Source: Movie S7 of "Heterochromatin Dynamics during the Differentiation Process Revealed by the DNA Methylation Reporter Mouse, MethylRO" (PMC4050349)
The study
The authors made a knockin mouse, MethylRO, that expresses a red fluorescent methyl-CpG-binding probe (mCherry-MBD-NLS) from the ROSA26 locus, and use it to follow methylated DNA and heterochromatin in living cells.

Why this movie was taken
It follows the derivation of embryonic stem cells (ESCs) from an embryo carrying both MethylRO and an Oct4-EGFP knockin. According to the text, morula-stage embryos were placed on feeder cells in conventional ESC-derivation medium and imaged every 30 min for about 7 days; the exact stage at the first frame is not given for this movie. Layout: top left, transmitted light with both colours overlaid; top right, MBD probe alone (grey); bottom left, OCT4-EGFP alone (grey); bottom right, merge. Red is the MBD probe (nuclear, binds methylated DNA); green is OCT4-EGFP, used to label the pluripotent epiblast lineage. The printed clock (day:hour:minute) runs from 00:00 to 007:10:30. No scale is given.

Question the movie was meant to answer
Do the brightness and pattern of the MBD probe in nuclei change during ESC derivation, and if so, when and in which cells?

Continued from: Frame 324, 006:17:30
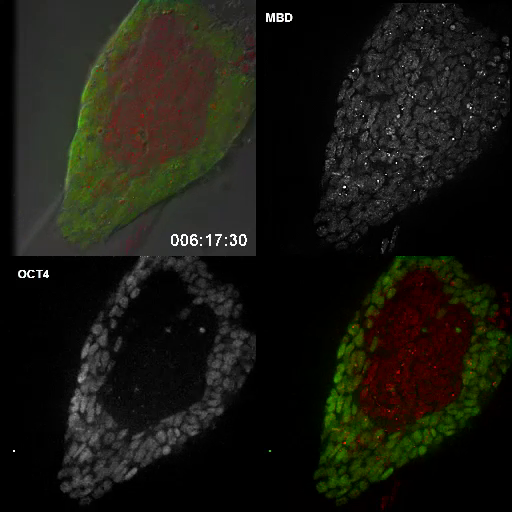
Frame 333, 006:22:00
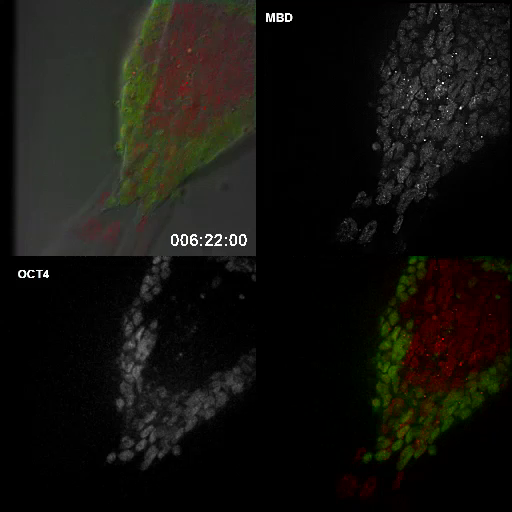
The OCT4-EGFP-positive shell now appears less complete and less uniform than I described. From about 006:20:00 its flank has gaps, and dim or OCT4-negative nuclei are mixed among positive cells in the tip, reaching from the core toward the outside. This emerges within about an hour, alongside newly visible large nuclei beyond the tip, so a deeper or tilted plane is more likely than rapid reporter loss. My "complete shell" was therefore true only of that plane, and OCT4-negative core and outside cells may still connect at another depth.

The outgrowth keeps moving, and its tip recedes with it, while debris lying beside it stays in place; the tissue is therefore really being displaced. Strands fan out behind the receding tip, and the tip nuclei are elongated along them. This fits a mass that pulls against cells still anchored to the feeders, although contraction of the feeder layer could also carry it.

The outside nuclei lack OCT4-EGFP and carry several distinct MBD foci, perhaps as spread trophoblast or endoderm. Some tip nuclei also look coarser, but flatter cells or better focus could explain this. Most shell nuclei stay finely speckled, giving no clear heterochromatin change.

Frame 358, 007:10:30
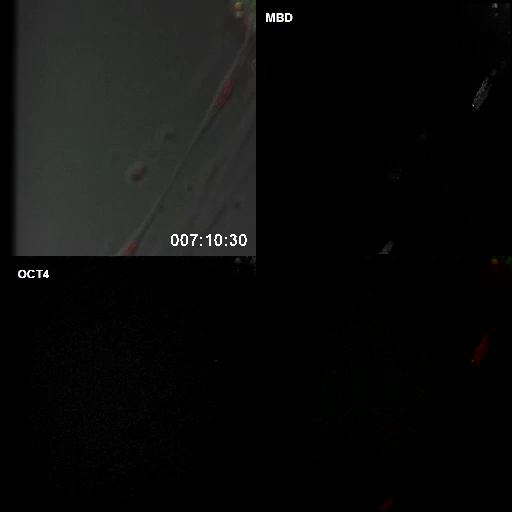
The outgrowth pulls away from its tethered tip cells, drawing them into a thin multicellular strand as most of the mass leaves the view. The tip narrows through 007:02:00. By 007:04:00 a few elongated OCT4-EGFP-positive cells are separated from it, with OCT4-negative cells between. From 007:03:30 to the end a loose rounded cell stays in place while the mass recedes one way; from about 007:06:30 strand cells move the other way. Contraction of the mass against adherent cells, or migration of those cells outward, probably stretches the strand.

The last stranded OCT4-positive cell dims by 007:08:30 and is then lost, through reporter loss, focus or leaving the view. The remaining strand nuclei are OCT4-negative, spindle-shaped and MBD-speckled, with some brighter foci; flattening could aid their visibility, and they could be spread trophoblast or endoderm.

Shell and core nuclei keep fine speckles while visible, so this interval shows no clear OCT4-lineage-wide MBD change.

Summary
A mouse blastocyst separates into trophectoderm and an inner cell mass whose pluripotent epiblast can yield ESCs. This embryo began as a cavity lined by cells with dim MBD probe. An even OCT4-EGFP glow filled the cavity area, dipped when the blastocyst collapsed at 18:30–19:00, recovered by 21:30, and fell again at the collapse of 001:04:00, after which the cavity was lost.

By 001:20:30 the embryo was a solid mass with a few OCT4-positive cells in a smooth lobe. These probably proliferated into a cap by 002:19:00, while OCT4-negative cells scattered or built a stalk. From about 003:00 the OCT4-positive cells formed a surface layer around a negative core. The layer was multilayered in places by 004:09:00 and nearly encircled the core by 004:16:30, then grew unevenly through day 6, with local gaps and probable cell death. From about 006:15:00 the mass moved through a still field, and after 007:02:00 it pulled away from adherent cells, leaving an OCT4-negative strand. ESC-like identity is plausible, but self-renewal was not tested.

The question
Yes, chiefly during the loss of the cavity on day 1. Wall nuclei are dim and finely speckled at 00:00. Between 001:03:30 and 001:10:30 typical nuclear brightness rises three- to fourfold across the embryo, wall nuclei included, and then holds; many central nuclei show distinct foci by 001:20:30. The rise is therefore not confined to OCT4-positive cells. A companion recording of this embryo in another plane also brightens, about twofold and more gradually, so a focus jump alone is unlikely. By 002:12:30 the brightest nuclei with the largest foci are loose OCT4-negative cells, while OCT4-positive nuclei are finely speckled. Frames 004:09:00 and 005:10:00 show fine speckles in both OCT4-positive and core nuclei, so OCT4 status does not by itself predict the pattern. Nuclei of both groups measure brighter on days 4–6, but part of that rise comes in a single step when the field was repositioned at 003:21:00, so I do not read it as a chromatin change. Probe level, depth, flattening and death limit conclusions about methylation.

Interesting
OCT4-positive cells surround an OCT4-negative core (004:09:00, 005:10:00). The core could be differentiating epiblast or enclosed extraembryonic tissue. I am confident of the arrangement in this plane, not of lineage. Full z-stacks, NANOG, SOX17, GATA6 and CDX2 staining, and lineage tracing would distinguish these.

The early OCT4-EGFP glow resolves no cells and follows cavity size through two collapses. In a companion OCT4-EGFP embryo the expanded cavity looks dark and EGFP lies in nuclei and the inner cell mass, so a glowing cavity is not a constant feature. EGFP leaked into the fluid or light from an out-of-focus inner cell mass could explain it; the recovery by 21:30 means the first dip was not a lasting loss, and I cannot choose between them. Z-stacks, fluid sampling or a membrane-tethered reporter would test this.

Loose OCT4-negative cells carry large MBD foci (002:12:30). In the companion plane, a marked nucleus of the blastocyst wall enlarges and gains bright foci through 002:05:00, as expected of trophoblast turning into giant cells. Other bright-focus cells turn diffuse and vanish (004:01:00–004:05:00), which suggests condensation before death. I am confident of the foci, but their cause may differ between cells, and mouse extraembryonic cells stay globally hypomethylated [PMC3692478], so larger foci need not mean more methylation. A live caspase reporter, lineage markers, DNA staining and single-cell methylation sequencing could separate these.

